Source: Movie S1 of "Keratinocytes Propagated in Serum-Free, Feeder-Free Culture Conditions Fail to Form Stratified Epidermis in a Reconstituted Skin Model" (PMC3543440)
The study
The authors take primary neonatal human epidermal keratinocytes (NHEKs), derived and kept without serum or feeder cells, grow them in different culture media, and compare their behaviour in flat culture and on a de-epidermalised dermis skin model.

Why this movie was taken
It is part of the basic description of the cells in monolayer culture. It shows NHEKs (passage 3 according to the matching figure) in KGM-Gold, a serum-free, low-calcium (0.1 mM) medium, without feeder cells; a companion movie (Movie S2) shows cells in serum-containing, high-calcium complete FAD medium with fibroblast feeders. Live imaging was done 48 h after plating, at 37°C and 5% CO2. Single greyscale transmitted-light view (it looks like phase contrast), no fluorescent marker described. One image every 20 min, stated as 6 h in total; the file has 17 frames, so the exact span is unsure. No clock or scale bar is visible in the frames supplied. Which of the four cell lines is shown is not stated.

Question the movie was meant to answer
How do keratinocytes in this medium look, move and interact with their neighbours over several hours?

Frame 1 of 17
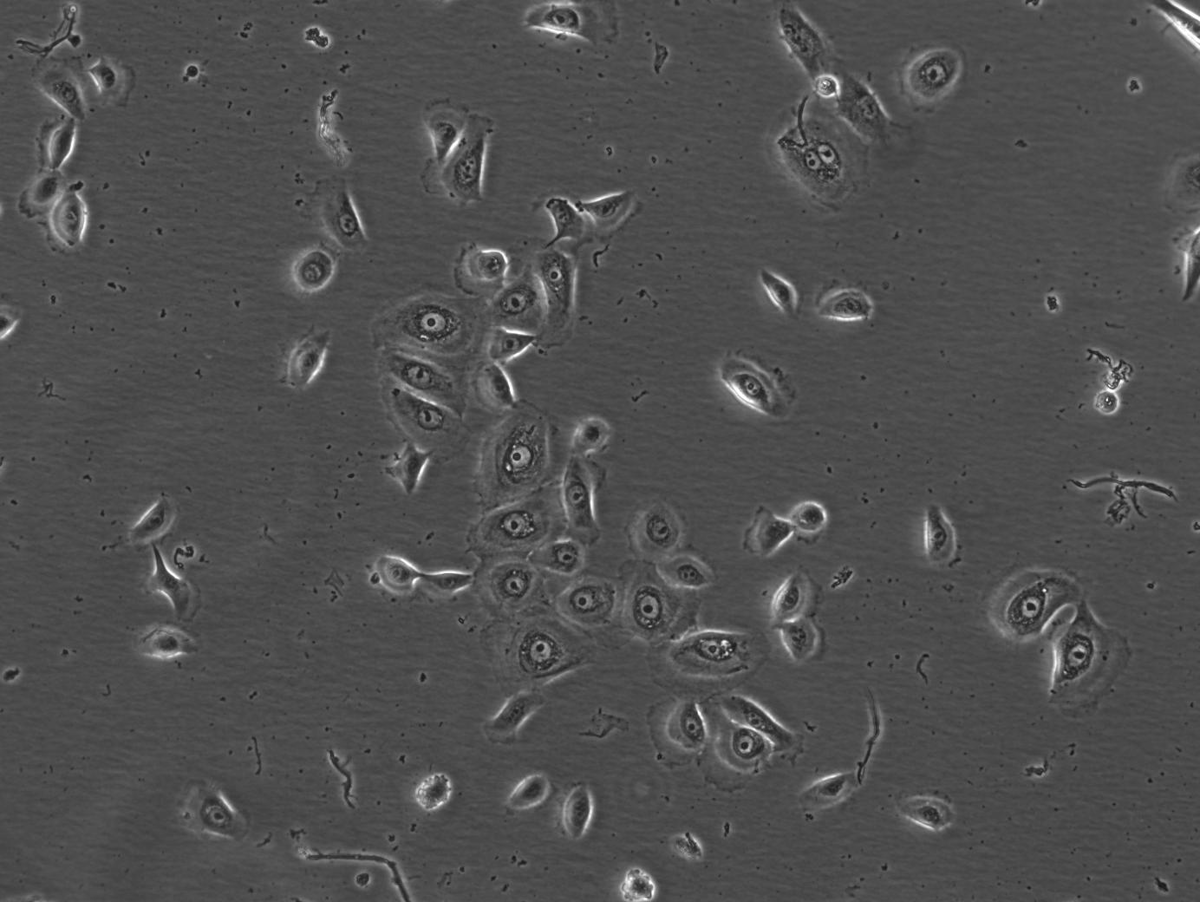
These primary human keratinocytes are epidermal progenitors adapted to life on plastic: each grips the substrate through integrins and pushes out an actin-driven lamella to crawl. In skin, and in high-calcium culture, E-cadherin junctions and desmosomes bind such cells into a sheet and calcium promotes differentiation. At 0.1 mM calcium those junctions are known to assemble poorly, so the movie asks how the cells move and treat neighbours when adhesion is weak but growth is supported.

Two days after plating, the culture is sparse, with single cells, pairs and one loose, irregular colony. Many cells look polarised for migration: a thin, fan-like lamella spreads on one side, while the opposite edge is thick, smooth and bright in phase, probably a contracted rear. One frame cannot prove movement. Within the colony, cells lie against one another yet keep distinct outlines and gaps, fitting loose contact rather than a sealed epithelium. Size varies: small compact cells sit beside broad, flat ones with prominent nucleoli and perinuclear granules, perhaps larger because they are ageing or beginning to differentiate. One large cell appears binucleate. A smooth round cell touching a spread neighbour could be entering mitosis or merely poorly attached; later frames should decide. A few granular, refractile bodies are probably dying cells.

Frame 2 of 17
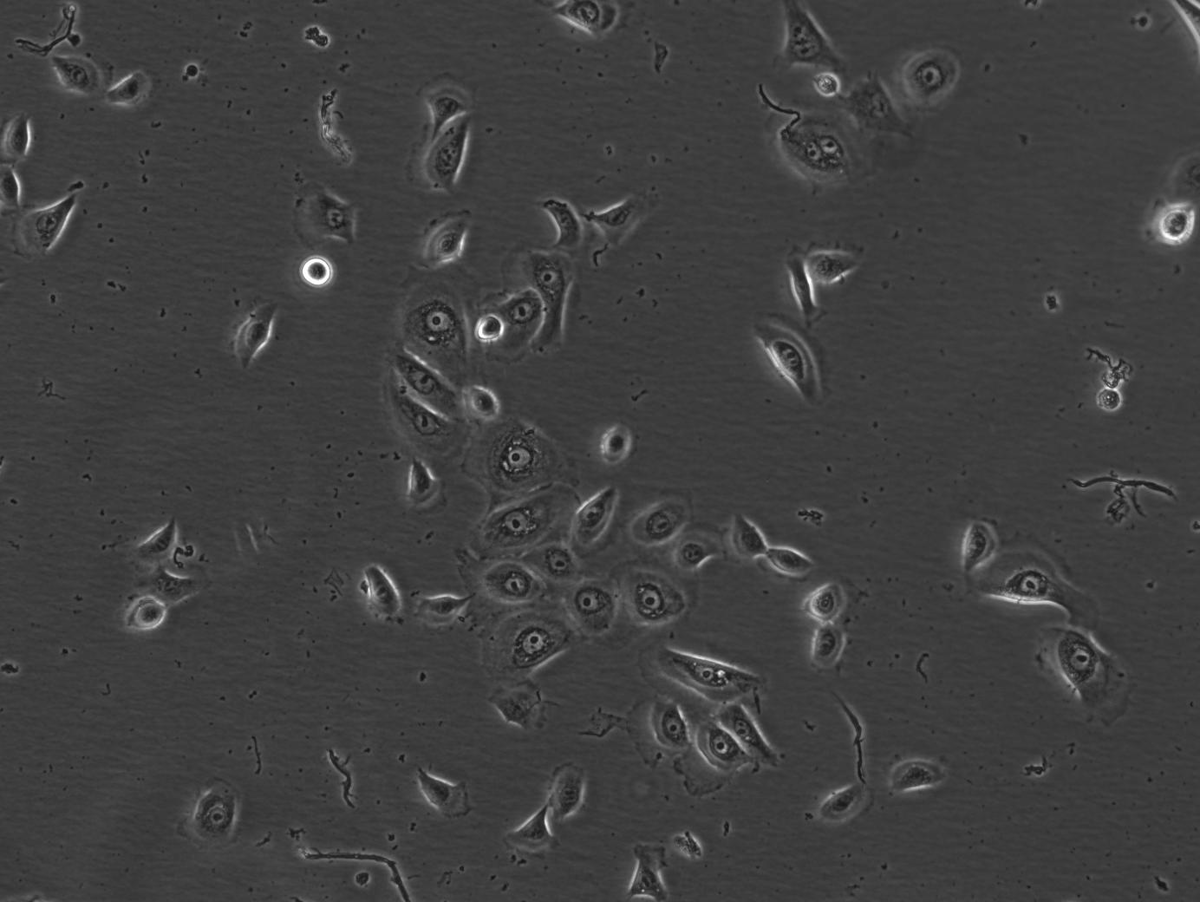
Within one interval, nominally 20 minutes, the smaller keratinocytes prove strongly motile and their contacts short-lived. The cell right of the colony's upper part has advanced about a body width toward its lamella, with its smooth, bright edge trailing, which supports the suggested front-rear polarity: probably Rac-driven actin assembly ahead and myosin contraction behind. A linked pair at the colony's left edge has come apart, while two small cells elsewhere have met. Such easy exchange fits weak cadherin adhesion at low calcium. The broad colony cells shift little, perhaps held by their larger adhesive area.

The round cell touching a spread neighbour has flattened again, so mitotic entry is unlikely; it may have been a recently divided daughter or a briefly retracted cell. Another cell left of the colony has rounded up sharply, a better mitotic candidate, though detachment is possible. Spread cells now occupy the places of two granular bodies I called dying, so these may have been blebbing cells that respread, although replacement by neighbours cannot be excluded.

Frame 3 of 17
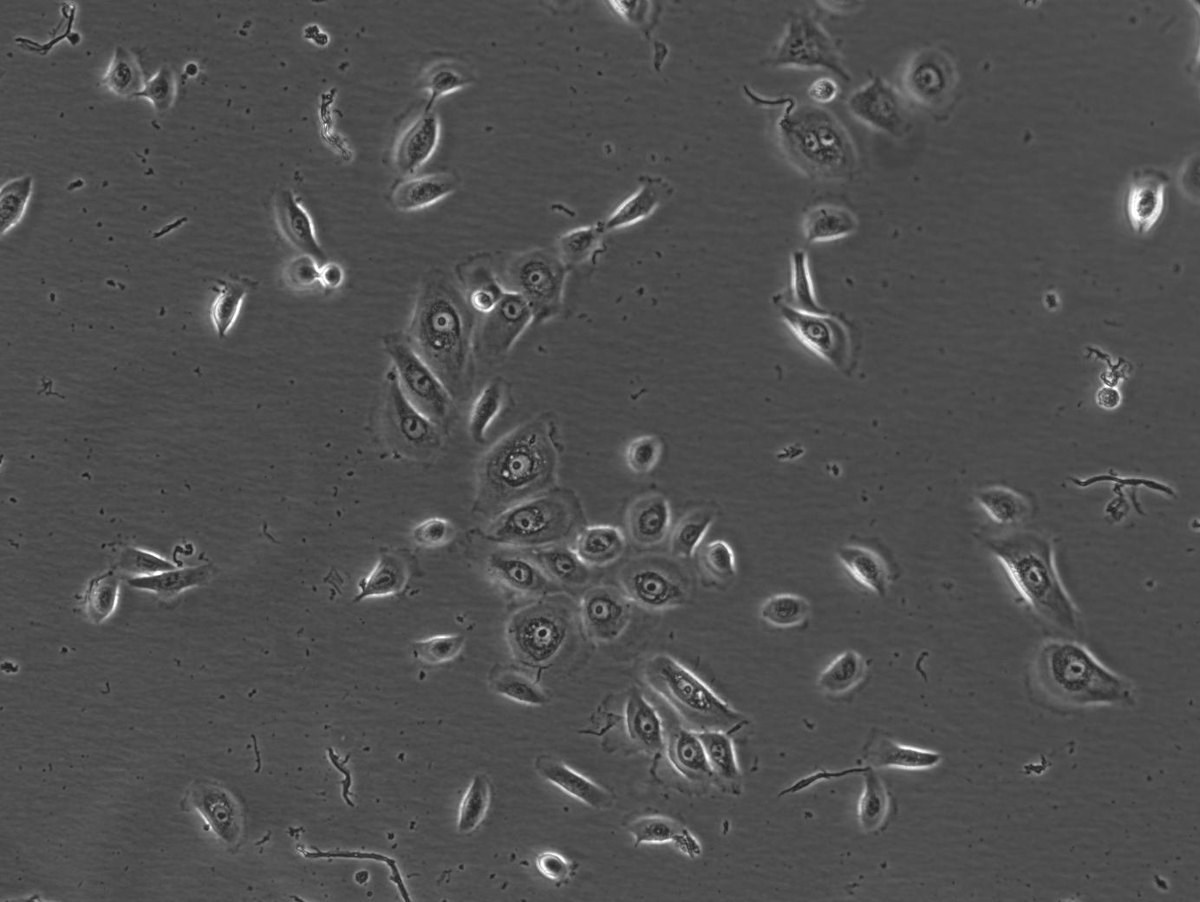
The rounded keratinocyte left of the colony has probably divided: two small, closely apposed bodies now occupy its place, with a bright junction between them. Passing from a rounded cell to a pair within one nominal 20-minute interval fits anaphase and cytokinesis, and strengthens mitosis over detachment, though the chromosomes and cleavage were not seen and one body is flatter than the other. An elongated neighbour now reaches toward the pair.

Elsewhere contacts keep turning over. Right of the colony, two linked pairs have dispersed into separate cells, and a slender cell has parted from one partner and now abuts a larger cell. The large cell at the far right has lost much of its fan-shaped lamella and narrowed, with smooth, bright edges along both sides, so even broad cells can reorganise protrusion and contraction quickly. Most large colony cells nevertheless keep their neighbours, so weak adhesion does not mean no cohesion. A small cell near the bottom has newly rounded, cause unclear.

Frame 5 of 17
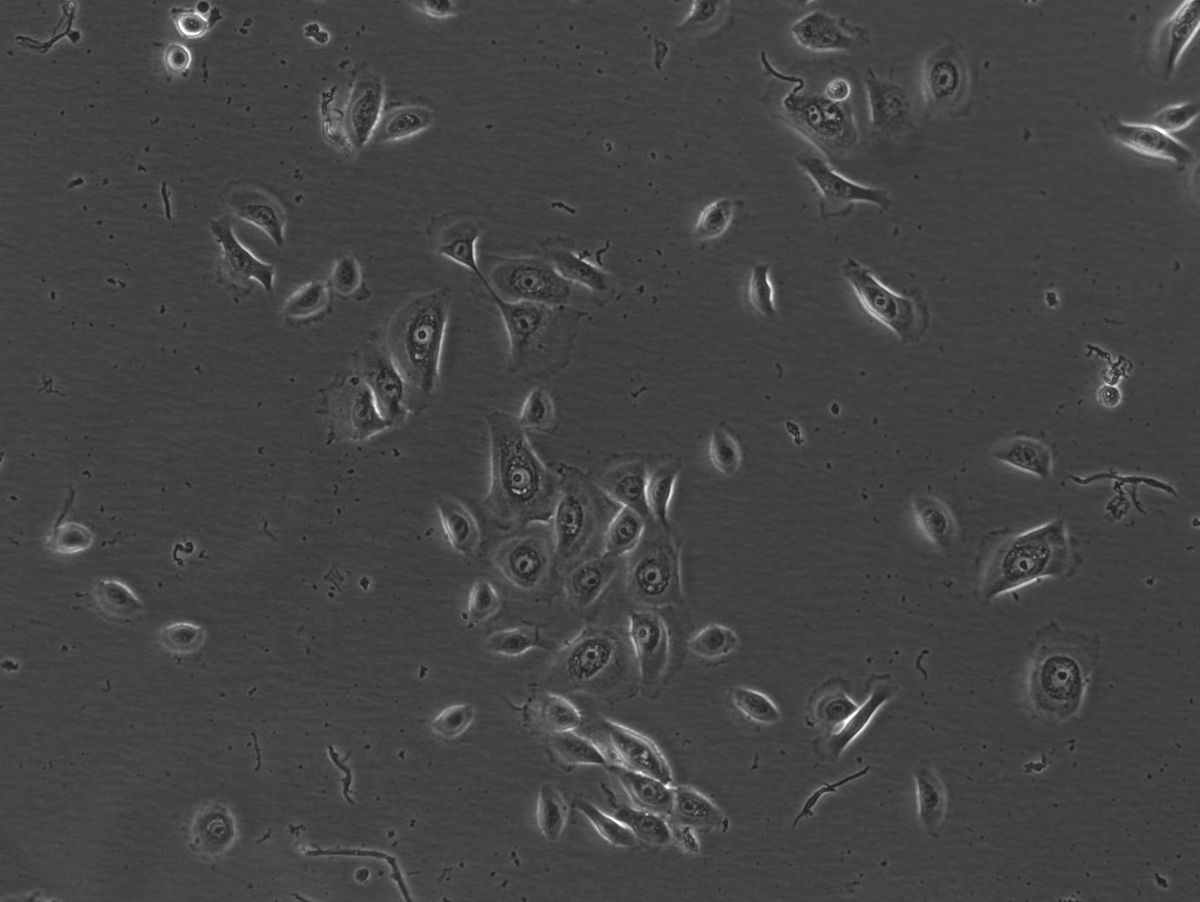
The rounded cell left of the colony did divide: its two bodies are now similar-sized, flattened daughters, each with ruffled edges of its own. A fine thread still joins them about 40 minutes after the pair appeared, probably an intercellular bridge not yet cut, so the sisters respread and began to move apart before abscission was complete. The small cell that rounded near the bottom respread as a single cell, so that rounding was not mitosis. At the upper left, both members of a pair have rounded brightly; mitosis or temporary retraction is possible.

Contacts act as reversible tethers. The large cell at the far right stretched out, then shortened and broadened after losing contact with its large neighbour, which now has lamella all around it. Probably both had been pulling on a shared attachment, though self-driven shape change could look similar. The left-hand trio has dispersed, while small cells have joined the cluster below the colony. The broad colony cells, nearly still at first, now rotate and slide past neighbours, and the colony's upper part is splitting into separate groups.

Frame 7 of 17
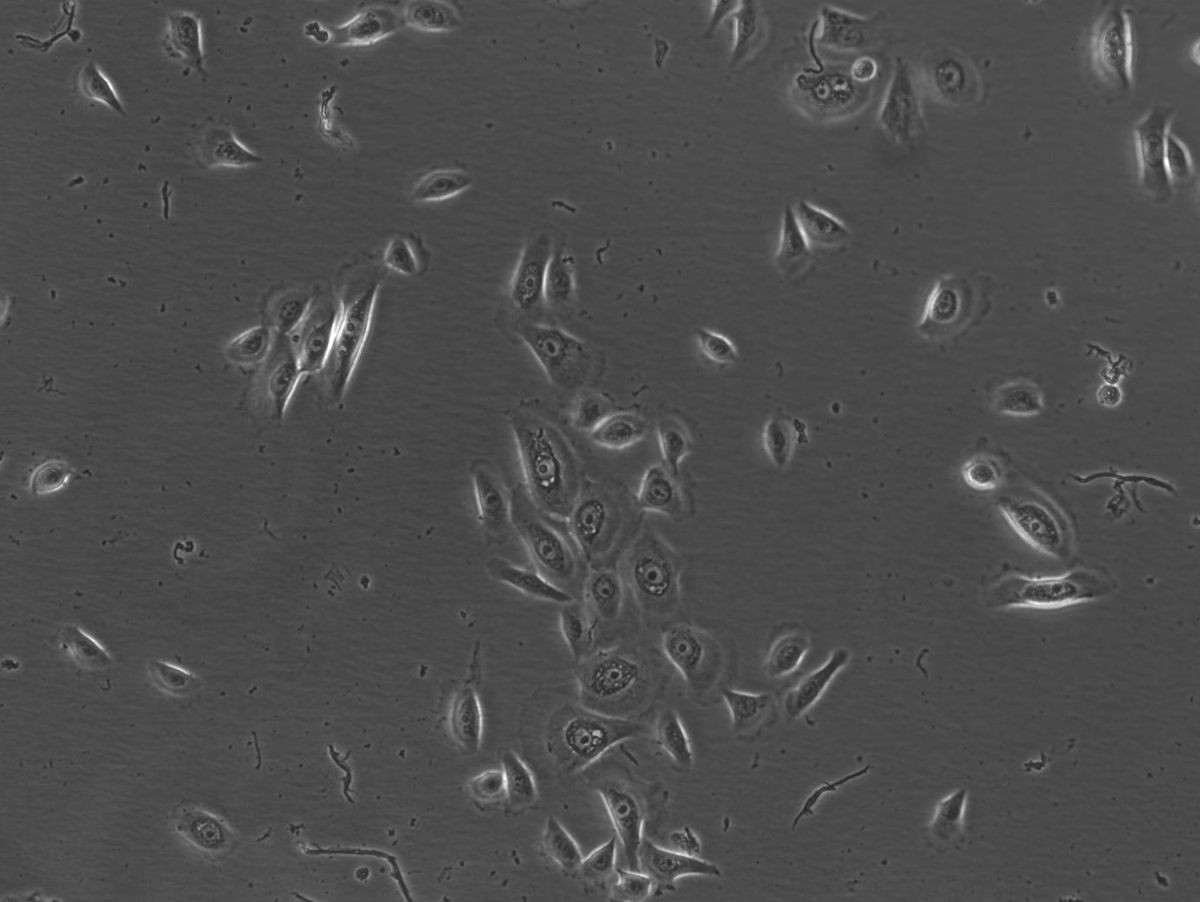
The keratinocytes build small groups as readily as they lose them, so contact here is dynamic rather than simply failing. The sisters from the division have separated: one has joined the trio at the colony's upper left, while the other briefly trailed a thin tail to the trio's largest cell and then moved to its tip. Another small cell has joined as well, and the group now lies tightly side by side, its largest cell drawn out and bright-edged, probably under tension. The cluster below the colony has meanwhile loosened. At the upper left, two paired cells travelled together past a granular residue that was already on the plastic, while between colony and right edge two single cells converged and touched. The colony's core largely keeps its neighbours.

The large isolated cell at the right, with lamella all around, has broken symmetry: it moved toward its former partner, its far side becoming a smooth, bright rear, and now lies close to it. Attraction is possible, but random polarisation could look identical.

The two bright round cells at the upper left each respread as a single cell, which favours retraction over mitosis. A small cell beside the large right-hand cells has newly rounded; its fate is open.

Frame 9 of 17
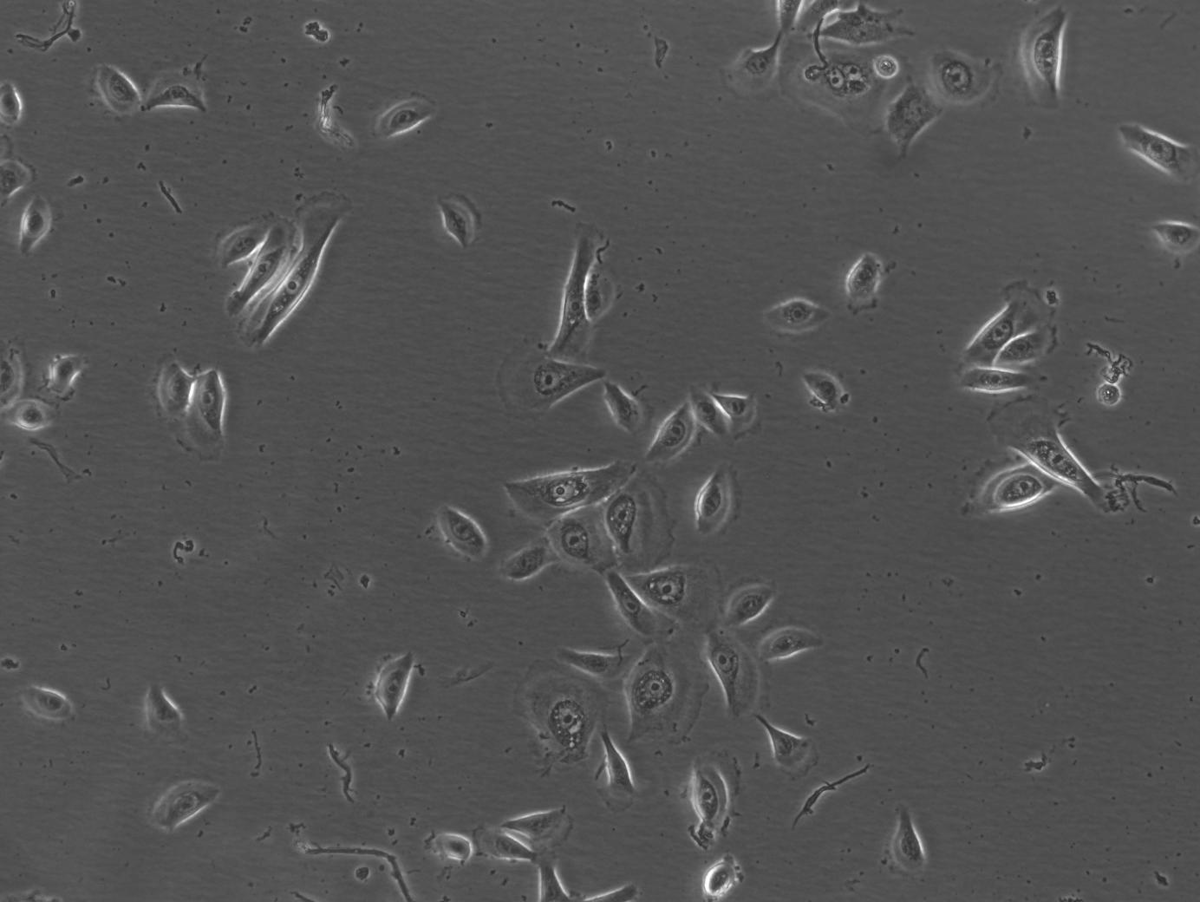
The keratinocytes now hold some contacts while tearing others, so weak adhesion leaves each group free to split under its own traction. At the upper left, the tight group stretched until only a narrow bridge joined two of its cells to the rest, then broke. The resulting trio and pair have moved apart, with lamellae on their far sides, and each keeps a bright side-by-side boundary. Opposed crawling probably overloaded the bridge, and the cells nearest each other stayed together.

Near the right edge, the newly rounded cell respread as one cell, so it had not divided, and joined two formerly single cells. The two large former partners now lie pressed together again, though attraction is still unproven. The pair that met between the colony and them has already parted.

Two cells left of the colony have shed their tails, which remain on the plastic as thin residues, probably because rear adhesions outlasted the pull forward. The colony itself is opening: small cells have left its upper part and gaps separate its broad cells, so its core no longer fully keeps its neighbours.

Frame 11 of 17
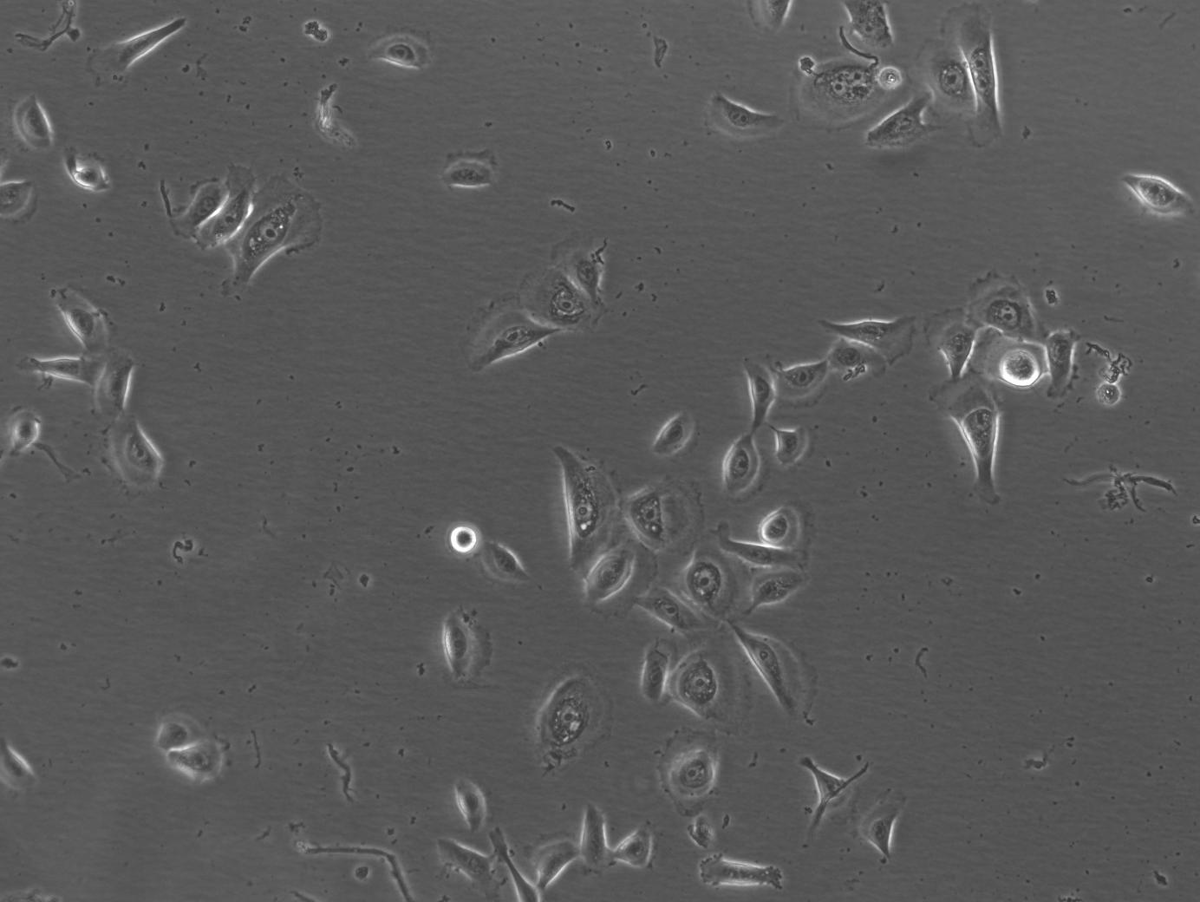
The keratinocytes keep redistributing between groups, and one large cell shows how suddenly traction can release. Near the right edge, the two former partners part again. One stretches between the small-cell trio and a branched strand of debris fixed to the plastic, where its tail is caught; then the tail lets go, and a brightly rounded cell with a thin spread skirt, most likely the same one, sits among the trio. Elastic recoil after rear detachment probably explains this, though mitotic entry remains possible.

Left of the colony, a previously spread cell has rounded completely and stayed round for two images, longer than most earlier retractions, which makes it a good mitotic candidate.

The colony's upper cells have separated as a trio, its long member now short and broad, as if tension had dropped. Meanwhile single cells, including the pair that had parted, have linked into a chain reaching toward the right-hand group. The upper-left trio holds together, but its sister pair has slid from side-by-side to end-to-end contact while meeting other cells, so even tight boundaries remodel.

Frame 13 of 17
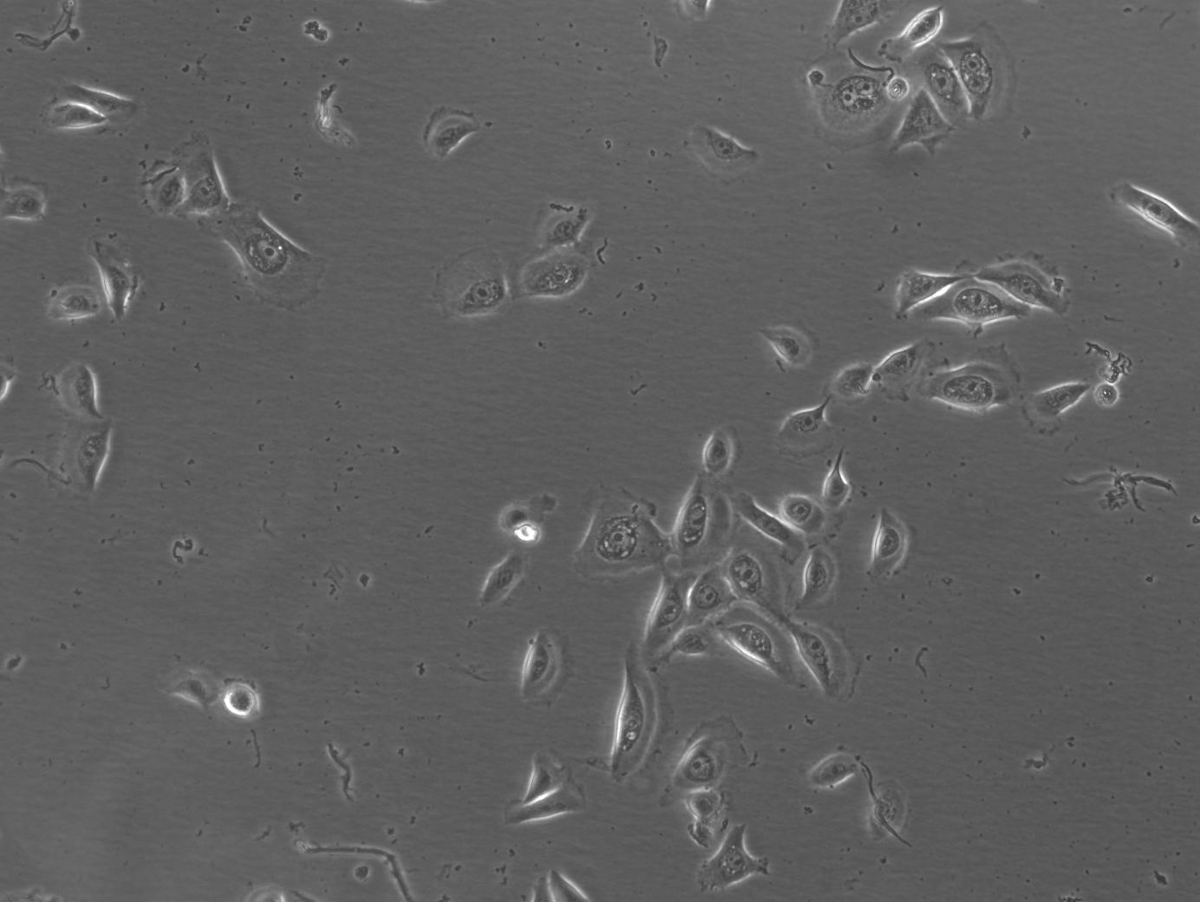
The keratinocytes confirm that sudden rounding is often released tension. The bright cell among the trio near the right edge respread within one image into a single flat cell between two neighbours, which supports recoil over mitosis. Its former partner drew in its tail and became broad, and two cells from the chain now reach it. The chain itself broke between its members, one of which keeps a thin tail pointing at its former link.

The colony, which had been opening, is closing again: lower cells have moved in against the core and small cells sit beside its right flank. A broad, formerly isolated cell has polarised, with a smooth bright rear and a lamella facing the colony, and its tip now touches it. Cohesion thus fluctuates, probably through chance encounters as much as adhesion.

The upper-left trio is yielding, its largest cell held only by a narrow bridge. The rounded cell left of the colony is flattening beside a second small body; division is possible, but blebbing could look alike. One of the lower-left pair has newly rounded.

